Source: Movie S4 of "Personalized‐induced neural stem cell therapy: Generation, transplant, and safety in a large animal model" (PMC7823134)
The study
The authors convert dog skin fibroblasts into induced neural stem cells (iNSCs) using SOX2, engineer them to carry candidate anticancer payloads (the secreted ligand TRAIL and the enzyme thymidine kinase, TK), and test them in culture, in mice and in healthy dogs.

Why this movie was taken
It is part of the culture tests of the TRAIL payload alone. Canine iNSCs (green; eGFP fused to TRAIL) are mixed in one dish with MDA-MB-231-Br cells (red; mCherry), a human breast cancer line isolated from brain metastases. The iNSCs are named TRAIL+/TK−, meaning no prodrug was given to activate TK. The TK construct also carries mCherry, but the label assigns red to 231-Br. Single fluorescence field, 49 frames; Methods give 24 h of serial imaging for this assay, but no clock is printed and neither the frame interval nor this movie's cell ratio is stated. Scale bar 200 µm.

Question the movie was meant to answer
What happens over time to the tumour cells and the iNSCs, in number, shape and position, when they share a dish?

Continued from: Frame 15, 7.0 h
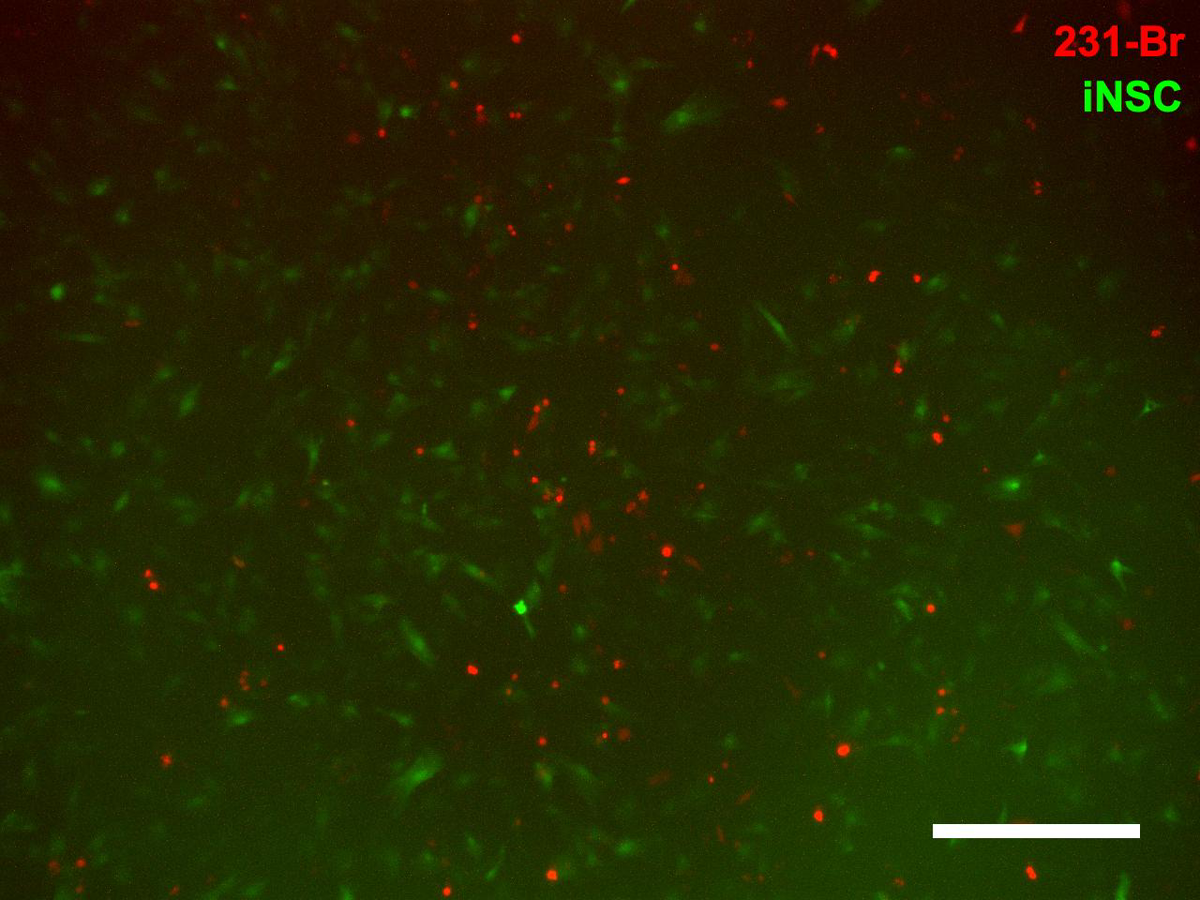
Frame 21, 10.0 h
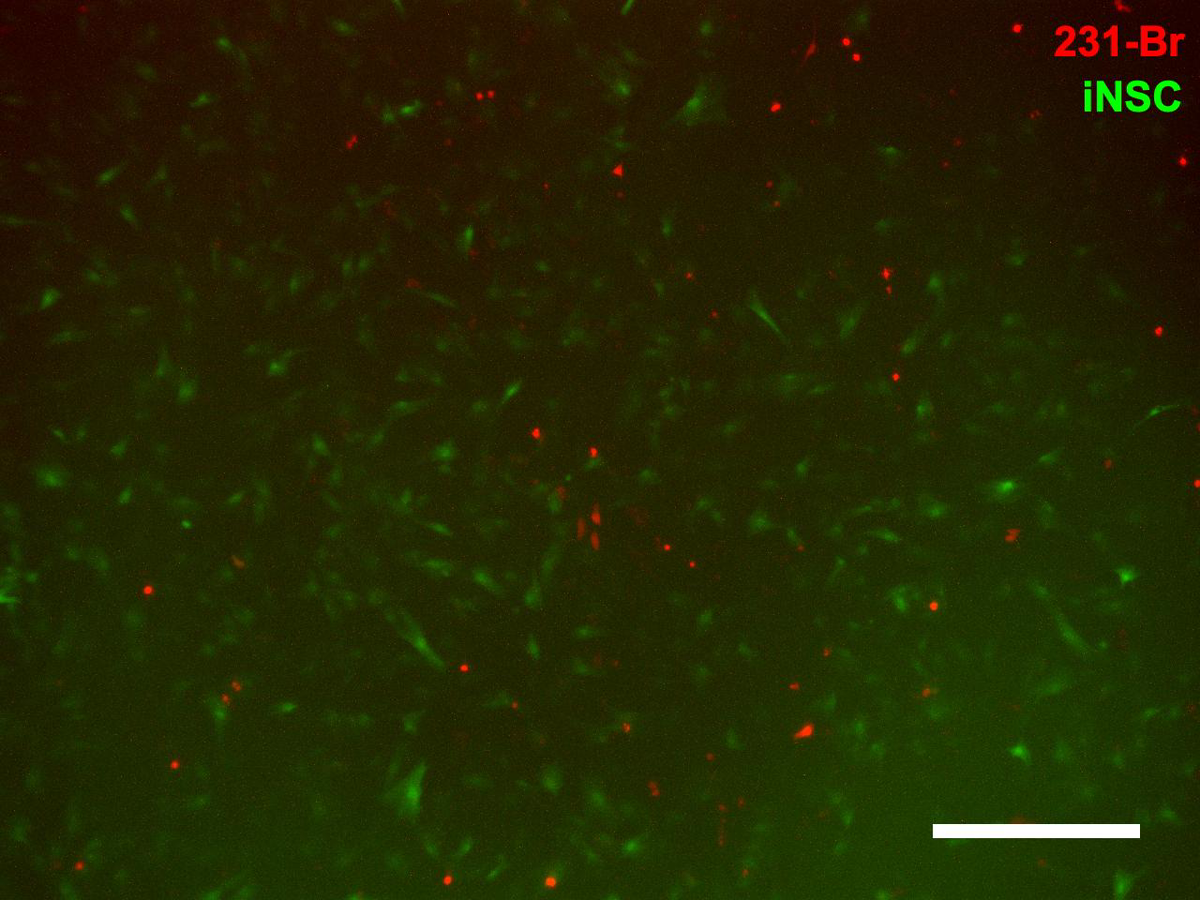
Tumour-cell loss continues: roughly half the mCherry-bright bodies present at 7 h are gone, while most iNSCs persist. Two round cells, right of and below centre, stay large until 8.5 h; the first gains a side lobe, then each is abruptly a much smaller sphere at 9 h. Both small spheres still hold bright mCherry at 10 h, so this sudden shrinkage fits apoptotic cells shedding fragments while the remaining body stays sealed, rather than membrane rupture, though caspase activity is not measured.

Survivors remain. The round tumour cell beside the branched iNSC becomes lobed at 7.5 to 8 h and rounds again, still bright at 10 h. A bright sphere at the lower right drew out a point at 8 h and is now a spread, wedge-shaped cell, so its rounding was reversible: it may have finished or abandoned mitosis, or recovered from a sublethal signal. Near centre, a few dim tumour cells stay spread as spindles, probably with a higher death threshold or slower response.

The round eGFP-bright iNSC disappeared within half an hour of becoming lobed, leaving no equally bright spread cell, so lysis or detachment is likelier than spreading. Another iNSC at the right edge has lengthened; this single loss does not show general TRAIL toxicity.

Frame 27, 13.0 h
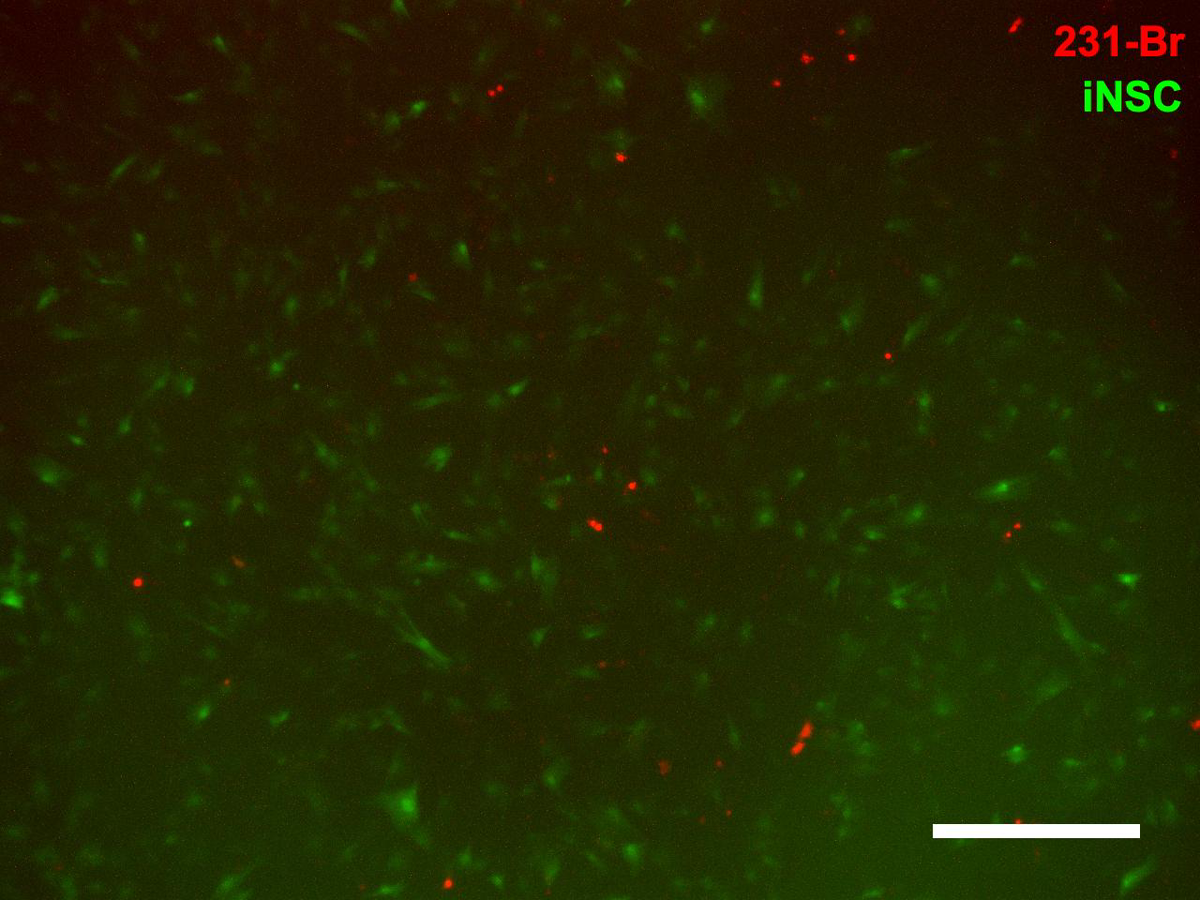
Tumour cells that had held out are now contracting, and mCherry-bright bodies fall by roughly half again while the iNSC population persists. Near centre, three dim cells are still spread at 10 h, then become bright spheres: one by 11 h and the other two by 11.5 h. Those two were separate spindles at 10.5 h and ended touching, so the joined pair is two contracting neighbours, not a division. Their spread shape therefore probably meant delay rather than lasting resistance. Just above, two compact cells break into small bodies and shrink to remnants by 12 to 13 h, a slower apoptotic-looking breakdown. The tumour cell beside the branched iNSC, bright until 10 h, is gone at 10.5 h, and the small sphere below centre is gone at 13 h. Such abrupt loss fits membrane rupture or detachment, in the second case hours after the cell had shrunk.

The wedge-shaped survivor at the lower right instead lengthens at 12.5 h and resolves into two similarly large, bright bodies at 13 h. Together they cover more area than the single cell did, so division, or separation of daughters from its earlier rounding, fits better than fragmentation. A cell at the upper right has also lengthened, so it still has working adhesions and cytoskeleton.

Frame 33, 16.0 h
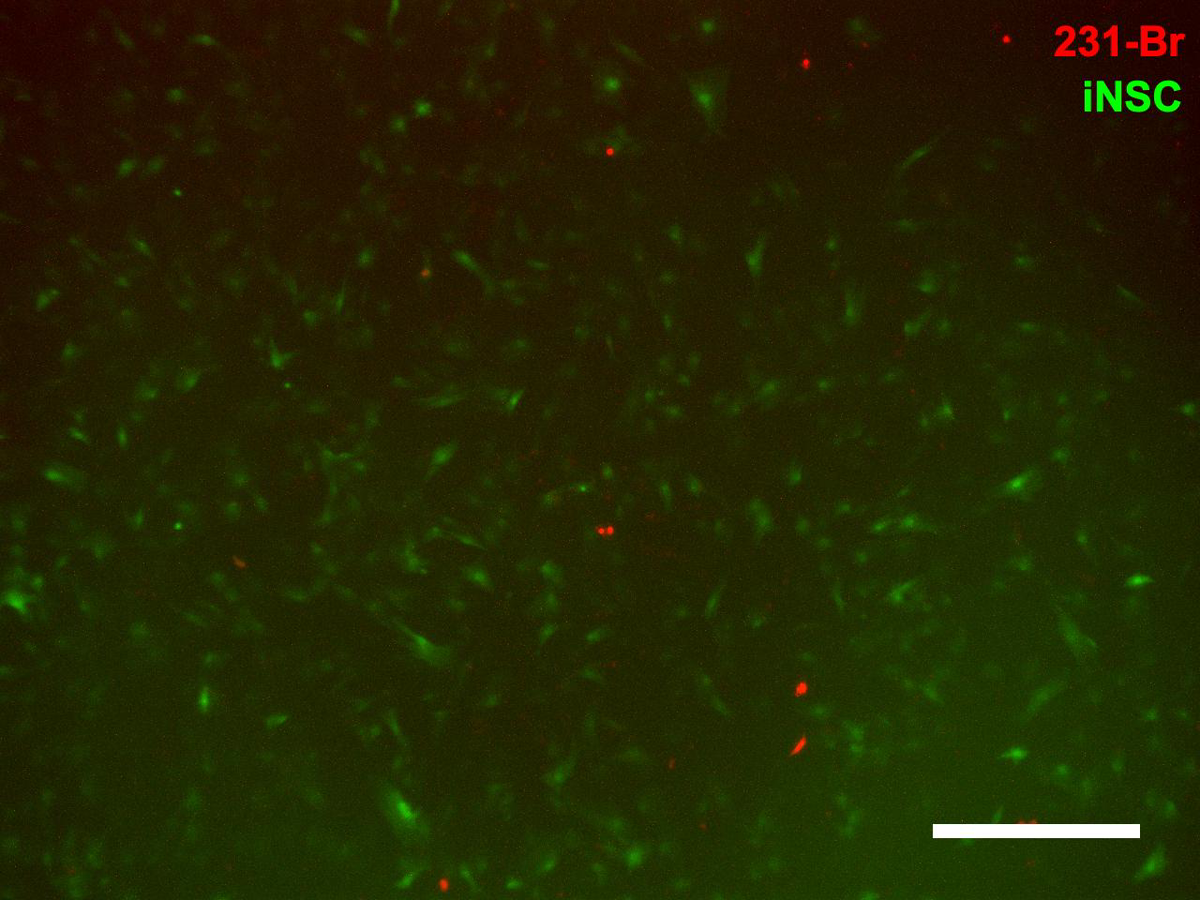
The tumour population is now nearly gone, with mCherry-bright bodies again falling by about half or more, while the iNSCs remain widespread and keep changing shape. The final losses are staggered: a round cell near centre disappears by 13.5 h, one at far left by 14.5 h and one right of centre by 15.5 h, while paired fragments farther right fade gradually by about 14.5 h. Abrupt loss fits rupture or detachment, gradual fading slower breakdown.

The upper-right cell that had lengthened now shortens, splits into small bodies by 14.5 h and leaves a shrunken remnant, which fits apoptosis. The two contracted neighbours near centre stay as small touching spheres with ragged edges and never respread, so both are probably dying although they still hold mCherry.

At the lower right, the putative daughters move apart. One stays a spindle; the other changes shape as it migrates about 40 µm, then rounds at 15.5 h and stops moving. Delayed death is possible, but its lineage's earlier reversible rounding urges caution.

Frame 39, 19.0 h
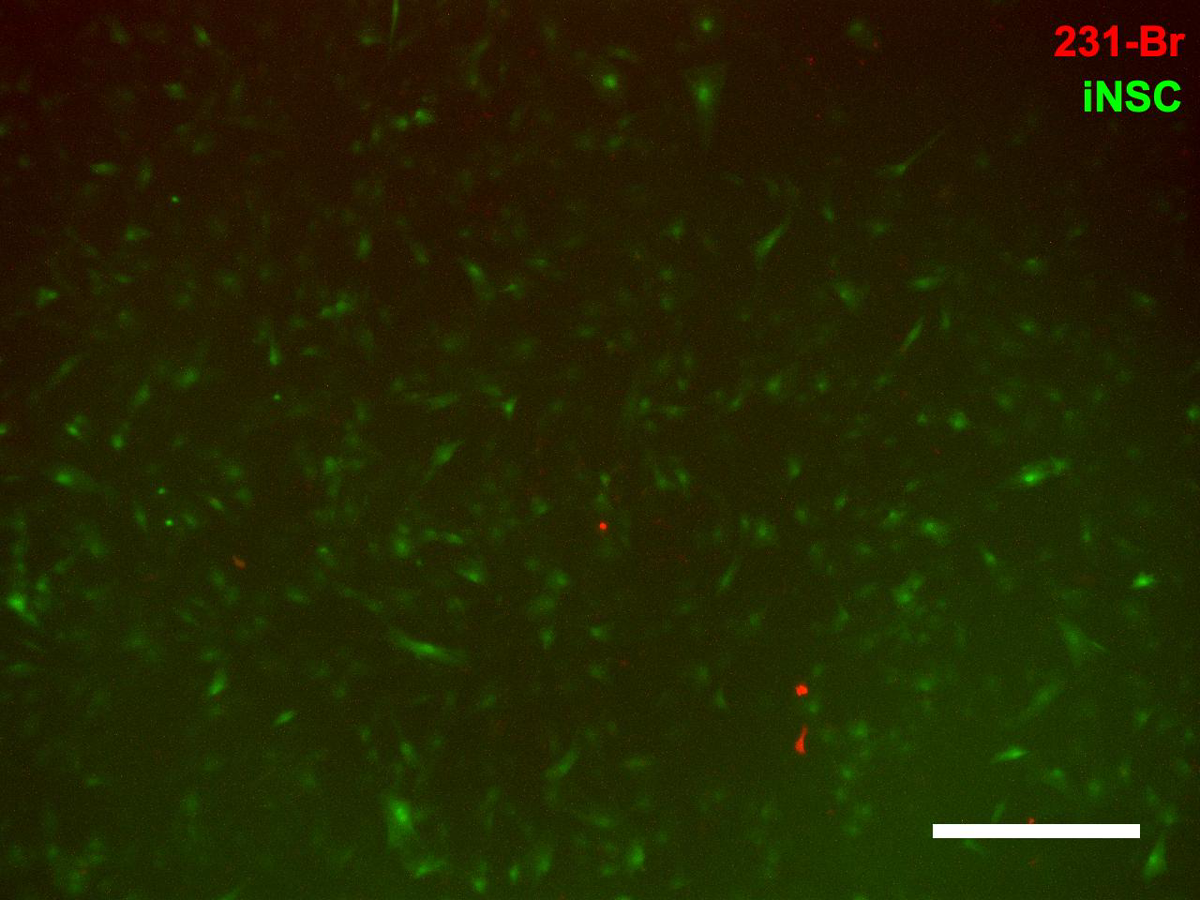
The tumour population is down to three conspicuous mCherry-bright bodies, plus a few dim remnants, while the iNSCs remain widespread. Two round tumour bodies near the top disappear by 16.5 h and one at the bottom by 17 h; another at the top fades to a trace by 18 h. Of the joined pair near centre, one sphere vanishes by 17.5 h while its partner keeps its mCherry. Two adjoining bodies in nearly the same surroundings thus lose signal at different times, so rupture or detachment is probably set partly by each body's internal state, not just TRAIL exposure.

At the lower right, one putative daughter stays spread and reshapes into a broad-ended, tapered cell, so it is probably alive. The other has stayed compact and stationary for 3.5 h, long for ordinary mitosis, and its outline has become knobbly. Sustained surface blebbing makes slow apoptosis likelier than stalled division, but its retained mCherry argues against rupture so far.

Several iNSCs lengthen, including two right of centre that become slender spindles, showing active cytoskeletons long after most tumour cells are gone.

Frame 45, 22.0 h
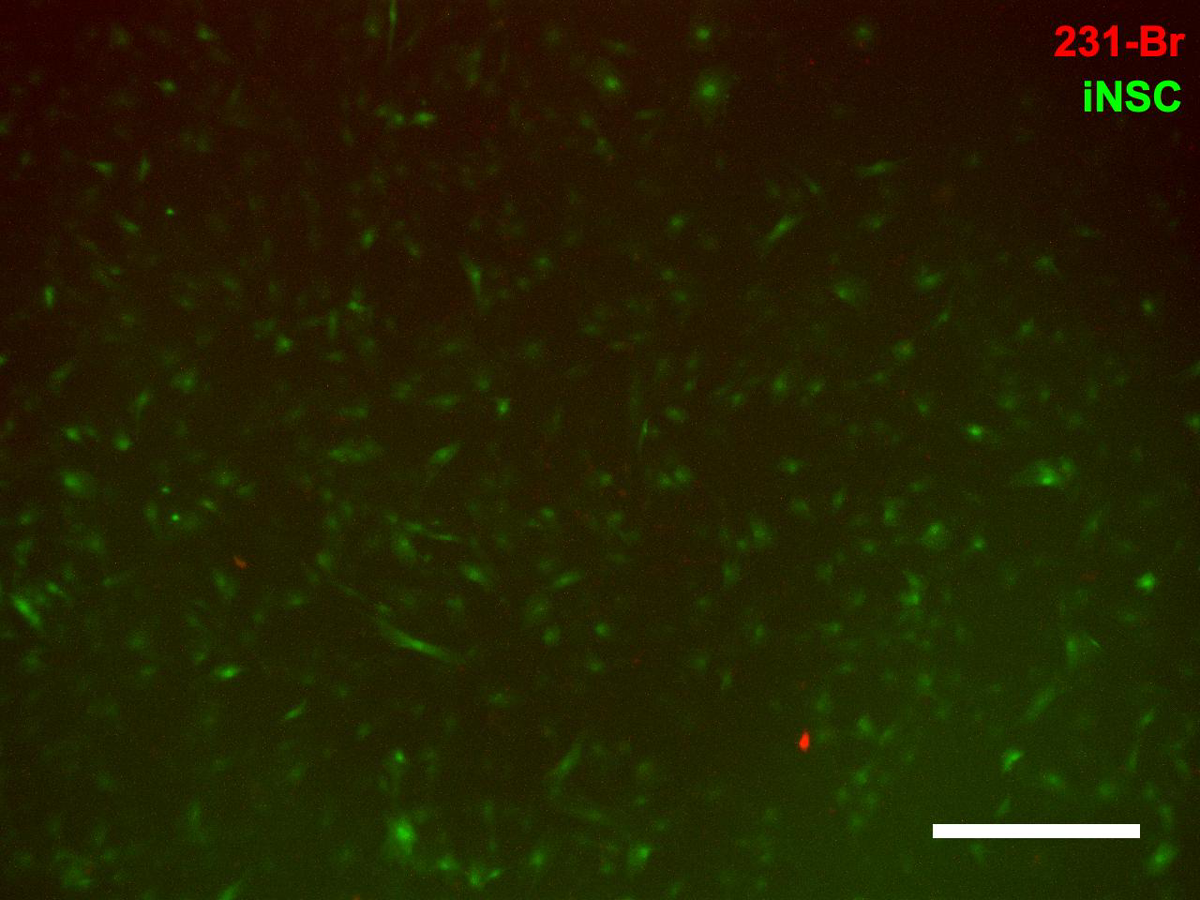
The last tumour cells are failing one by one, leaving a single conspicuous mCherry-bright cell among widespread iNSCs. The surviving sphere of the joined pair near centre vanishes by 20.5 h, about three hours after its partner, by rupture or detachment. At the lower right, the round putative daughter shrinks by 20.5 h and is gone by 21 h. More than five hours of rounding, then shrinkage and abrupt loss, now favours slow death over stalled division, probably with caspases acting late.

Its putative sister stays a spindle until 21.5 h, then shortens into a compact body by 22 h. It still holds mCherry, so its membrane is probably intact, and its lineage has rounded reversibly before; this could be delayed apoptosis, mitosis or simple retraction.

Most iNSCs persist and keep remodelling. Near the top, a tailed one gradually draws in its tail and becomes compact while keeping its eGFP, which fits migration or division at least as well as injury.

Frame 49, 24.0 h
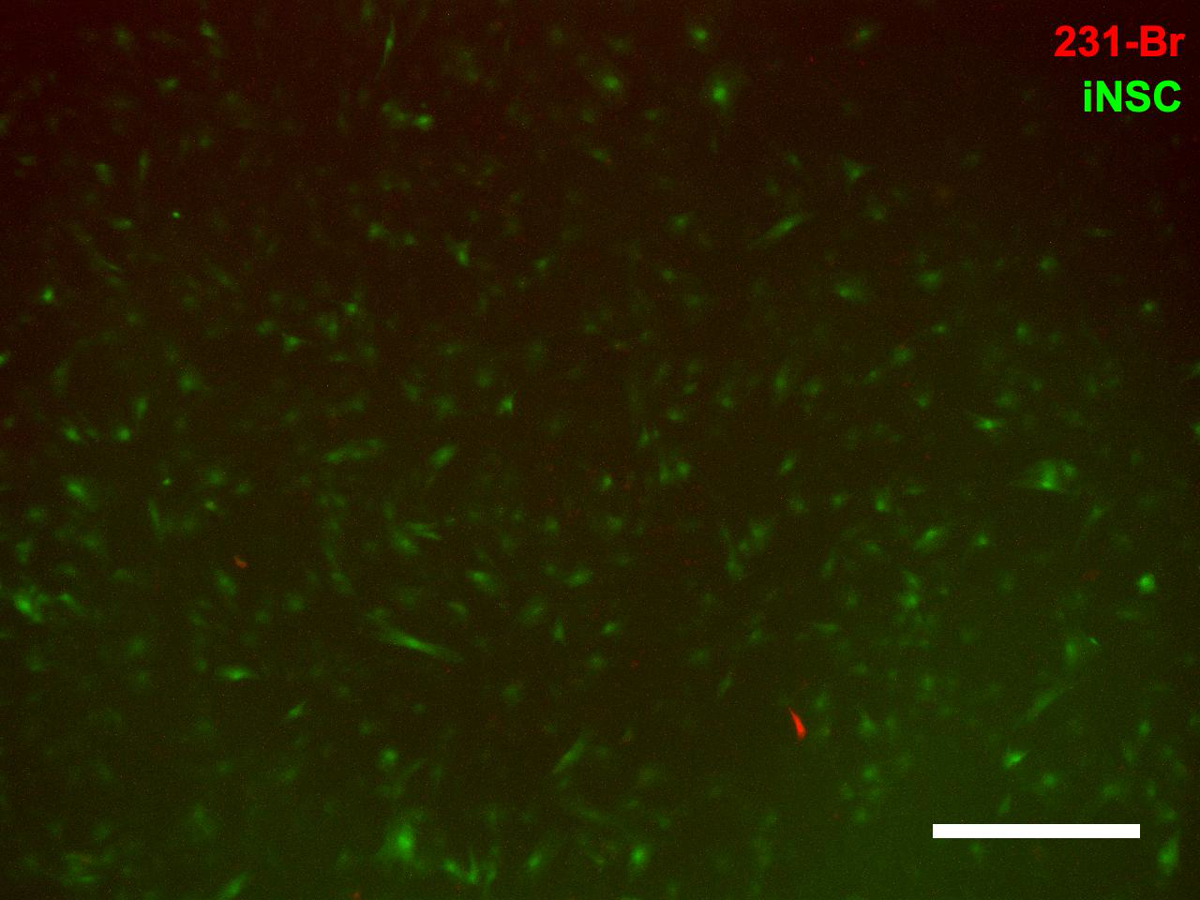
The last conspicuous tumour cell is still alive: it re-extends instead of breaking up. From a compact body at 22 h it draws out a point by 22.5 h, becomes a long, curved, tapered cell by 23.5 h and shortens only slightly by 24 h, keeping its mCherry. That needs adhesion and a working cytoskeleton, so its earlier shortening was probably motile retraction. A high death threshold, perhaps from low DR4/DR5 or high c-FLIP or XIAP, could explain its survival. It need not be a lasting inherited trait: its putative sister died, and in other cell lines newly born sisters die at similar times but soon diverge (PMC4461398), while escape from TRAIL was not heritable (PMC6848270). The dim remnant at the left neither moves nor respreads and keeps the same brightness throughout, so it is probably debris.

The iNSCs remain widespread and keep remodelling; one near the upper centre draws in its tail. Over 24 h nearly all tumour cells are lost while eGFP-marked bodies are at least as numerous as at the start, as expected for selective TRAIL killing, but without a TRAIL-free control this movie cannot prove the cause.

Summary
Canine iNSCs make a TRAIL–eGFP fusion. In other work, TRAIL binds tumour death receptors and activates caspases, while many normal cells resist it. At 0 h, numerous mCherry-marked 231-Br cells, round and spread, lay among the iNSCs. By 2 h many spread tumour cells had contracted into round bodies or clusters, with little net loss, while iNSCs spread and grew processes. Some rounding reversed, and some cells that dimmed were only flattening, so neither sign alone meant death. Net loss began at about 2.5 h: total mCherry signal was down by about a third at 3.5 h, half at 5 h and 70% at 7 h, probably through apoptosis ending in membrane rupture or detachment. The number of bright bodies fell by roughly half again by 10 h and by 13 h. Three dim, spread cells near the centre contracted only at 10.5–11.5 h. A handful persisted at 16 h, three at 19 h and one conspicuous cell from 22 h, which re-extended by 24 h. The iNSCs stayed widespread and kept remodelling throughout, apart from one clear loss at about 7.5 h.

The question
Tumour cells round up, fragment and nearly all disappear in place, leaving one conspicuous spread cell, while iNSCs persist, spread, elongate and remain dispersed without gathering around tumour cells. The movie answers this clearly for tumour number and shape: compare 0, 2, 7, 16 and 24 h. It answers partly for iNSCs: eGFP-marked bodies are at least as numerous at 24 h as at 0 h, but out-of-focus cells and varying eGFP prevent exact counts or lineage tracking. Loss of mCherry does not always equal death, but preceding fragmentation, the survivor's sustained mCherry and a dim remnant of constant brightness argue against bleaching. Cause is not established: there is no TRAIL-free iNSC control, caspase reporter or replicate here, and the 24 h timing is derived from frame number. In the paper's migration movies, dense 231-Br sheets facing iNSCs or fibroblasts keep their mCherry, so the cells are not simply fragile in culture. Those sheets are not mixed with the other cells, however, and the caption does not state what payload the iNSCs there carry.

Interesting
First, tumour cells die hours apart, and two adjoining cells near centre that contracted together disappear about three hours apart (by 17.5 and 20.5 h). I am confident of the timing spread, less of its cause. In other cells given TRAIL with a translation blocker, the committing mitochondrial step ranges from 40 min to 8–12 h (PMC4461398). Differing receptor, c-FLIP or XIAP levels could set it; caspase-8 and caspase-3 reporters under uniform recombinant TRAIL would test this.

Second, the lower-right lineage rounds and re-extends, apparently divides around 13 h, and ends with one daughter dead by 21 h and one spread survivor. This could mean partial resistance or chance; confidence is low with one lineage, and the daughters' different fates argue against a fixed inherited resistance. Recovering survivors and rechallenging their descendants would separate heritable from transient tolerance; published results differ, with no inheritance in other lines (PMC6848270) but reduced sensitivity in MDA-MB-231 after TRAIL exposure (PMC4855669).

Third, a round tumour cell beside a branched iNSC on the right persists from 0 to 10 h, outlasting most others, then vanishes by 10.5 h. More broadly, tumour cells nearer to an iNSC than the median distance of about 20 µm were not lost detectably sooner than those farther away. Contact may therefore not speed killing, fitting a diffusible signal, though iNSCs are so widespread that few tumour cells are truly far from one. Confidence is low to moderate; conditioned medium, a membrane-separated co-culture and TRAIL blockade would test it.

